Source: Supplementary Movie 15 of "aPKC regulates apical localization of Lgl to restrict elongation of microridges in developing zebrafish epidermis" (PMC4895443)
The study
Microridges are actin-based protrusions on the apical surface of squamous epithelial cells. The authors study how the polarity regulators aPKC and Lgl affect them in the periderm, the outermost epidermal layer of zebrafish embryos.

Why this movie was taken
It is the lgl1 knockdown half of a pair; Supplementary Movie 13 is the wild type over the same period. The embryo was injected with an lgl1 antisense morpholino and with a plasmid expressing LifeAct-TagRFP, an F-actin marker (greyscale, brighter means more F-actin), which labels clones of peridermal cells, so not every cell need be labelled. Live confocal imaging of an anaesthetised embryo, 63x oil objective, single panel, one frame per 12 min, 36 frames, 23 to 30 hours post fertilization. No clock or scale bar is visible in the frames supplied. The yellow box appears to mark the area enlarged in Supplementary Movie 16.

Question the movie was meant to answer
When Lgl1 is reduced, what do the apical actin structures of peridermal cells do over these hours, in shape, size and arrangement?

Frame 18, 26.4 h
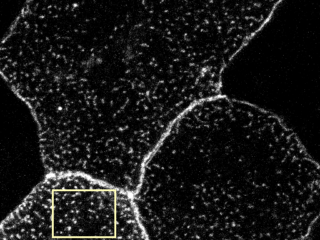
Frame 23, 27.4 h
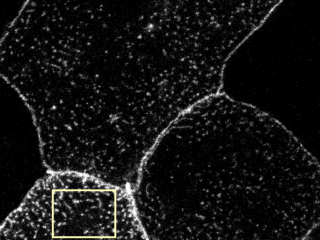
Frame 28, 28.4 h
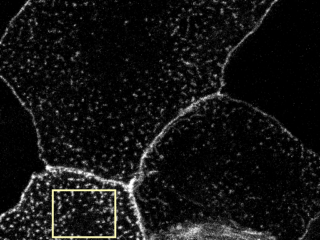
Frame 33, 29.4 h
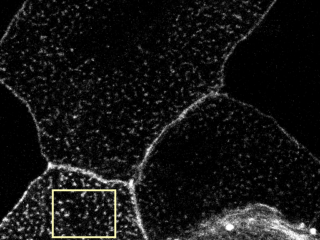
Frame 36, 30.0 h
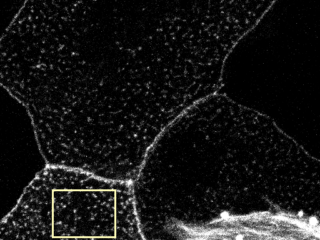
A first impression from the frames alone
A dense fibrous F-actin body appears late and remodels faster than anything in the periderm. Seen: haze and then parallel fibres appear from 28.0-28.4 h. They form a band, push out a ragged point by 29.2 h, round into an arc at 29.4 h, broaden into thick bundles by 29.8 h and carry a small spike at 30.0 h. The large neighbour's belts barely move meanwhile. Inference: the lack of matching belt deformation suggests a separate cell or layer, such as a migrating or contracting deeper cell, or a cell leaving or entering the epithelium. Basal bundles of the large neighbour itself, newly in focus, remain possible. That cell's pegs had already faded before the body appeared, so an internal change of state such as preparation for division cannot be dismissed. The background does not predict it.

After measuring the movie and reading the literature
A fibrous, actin-rich mass enters at the edge
In the last two hours of one film of zebrafish embryo skin, a broad mass packed with actin fibres appears at the bottom edge, pushes out a ragged tongue that shrinks back within 12 minutes and gains bright beads; it may be a separate moving or sick cell above or below the skin cell, but this is one cut-off event and its layer and cause are untested.

What could not be tested comes first. The movie gives no depth, layer marker or view below its edge, and no second lgl1 embryo was filmed. There is one event, so its cell type and cause are unknown.

The event itself is real. At the bottom edge, under the labelled cell on the right, a haze appears at 27.6 h (frame 24), and by 28.2-28.4 h it is a band of curved fibres. Local brightness rises from about 17 to 140, while the rest of that cell stays at 6-7 and the central cell near 12. The front reaches 52 pixels at 29.2 h, advancing up to 27 in one interval, and falls back to 38 in the next. Bright round beads, not in the first description, appear from 29.0 h. One moves against the front in two of four intervals, which is hard to reconcile with static fibres coming into focus. Sharpness elsewhere is steady, although a local tilt remains possible.

Parts of the first account need narrowing. The mass outpaces the one belt point I measured, but pegs turn over between frames, so 'faster than anything' is not supported. In two frames the mass appears to lie on both sides of the lower-right belt. If so, it is not the neighbour's own cortex. The measurement there is ambiguous, since signal beyond the belt was already high in frame 25. Fading of the neighbour's pegs is mostly shared by the central cell, though slightly stronger.

In the wild-type partner a periderm cell divides: pegs thin, a furrow cuts in and a compact star remains. The mass here spreads instead and draws no visible border inward, so division is unlikely but not excluded. Thin, faint lamellae pass beyond labelled borders in the three other movies viewed at raised gain. None approaches this size. By eye, none of five other movies shows such a body; my automatic search was too unspecific to confirm that.

The marker is not layer-specific and whole stacks were recorded, so a labelled cell in another layer could be seen. I put a separate cell, or its process, at about 55%, and the neighbour's own basal actin at 27%.

The text and Fig. 4, the figure for this experiment, do not report it. The nearest paper I opened describes lamella-forming basal cells in pen/lgl2 mutants at 5 days. What is left as new is one unidentified body; no link to Lgl1 is shown. It may well be a bystander entering the frame.

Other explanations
(a) Lamella of an off-field labelled periderm cell sliding under its neighbour: about 15%, within the 55%. For: thin faint lamellae beyond labelled borders in 3 of 3 other movies viewed at raised gain (s3, s15, s7). Against: those are dim and narrow. s5 and s9 were not viewed at raised gain.

(b) Dying or extruding labelled cell: about 18%, within the 55%. For: beads, rising brightness. Against: no shrinking outline in view; a tongue forms midway. No death marker.

(c) The neighbour's own basal actin, contracting or brought into the stack by local tilt: about 27%. For: it starts inside that outline; faint lines ahead of it. Against: apparent belt crossing; no focus change elsewhere.

(d) Division of the neighbour just outside the field: about 9%. For: its pegs fade slightly more than the central cell's; in wild-type s15, 1 of 1 completed division shows pegs thinning before an actin furrow and star, and PMC4309568 reports peg loss before cleavage. Against: in s15 there is a furrow at frame 27 and a compact star by frame 28 with the outline pinched in; here the signal spreads for 2 h and the visible belts are not drawn in.

(e) Drift or tilt of static deep tissue: about 8%. Against: opposite bead and front motion in 2 of 4 intervals.

(f) Display or splice artefact: below 1%.

Macrophage: not tested; size and long parallel bundles would be unusual (inference).

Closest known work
Nearest: PMC2771016 (opened). In pen/lgl2 mutants basal epidermal cells flatten, form lamellipodia-like structures and move, imaged live at 5 dpf. Same: lgl family, zebrafish epidermis, lamella-like shape change. Differs: lgl2 not lgl1, 5 dpf not 28-30 hpf, GFP in a known layer. Left as new: only one unidentified actin-rich body in one lgl1 morphant.

PMC4309568 (opened): microridges disappear before cleavage and re-form during it; bears on the division rival; no fibrous body in the passages read.

PMC8496789 (opened): rounded periderm cells are reintegrated, or extruded when grhl3 is also reduced; other genotype and age.

PMC7810754 (abstract only): lamellipodia and discontinuous actomyosin cables in neighbours of extruding cells.

PMC7688310 (abstract only): flat lateral line primordium cells extend lamellipodia against the overlying skin.

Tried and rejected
Global focus shift: sharpness elsewhere steady. Display scaling: other areas flat while the strip rises more than sixfold.

Uninformative or against me: the automatic search for broad actin patches found the wild-type division star but also ordinary texture, giving up to 4375 px in s5 against 4236 here, so it cannot support absence elsewhere. Peg-flow correlations were too low (0.09-0.35) to say whether pegs are pushed. Local contrast could not show pegs over the body. Corner signal beyond the belt was already 94 in frame 25. Automatic belt tracking failed once the body arrived; traces at x=300 and y=215 hit window limits and were discarded. Not run: a fitted line for the lower-right belt.

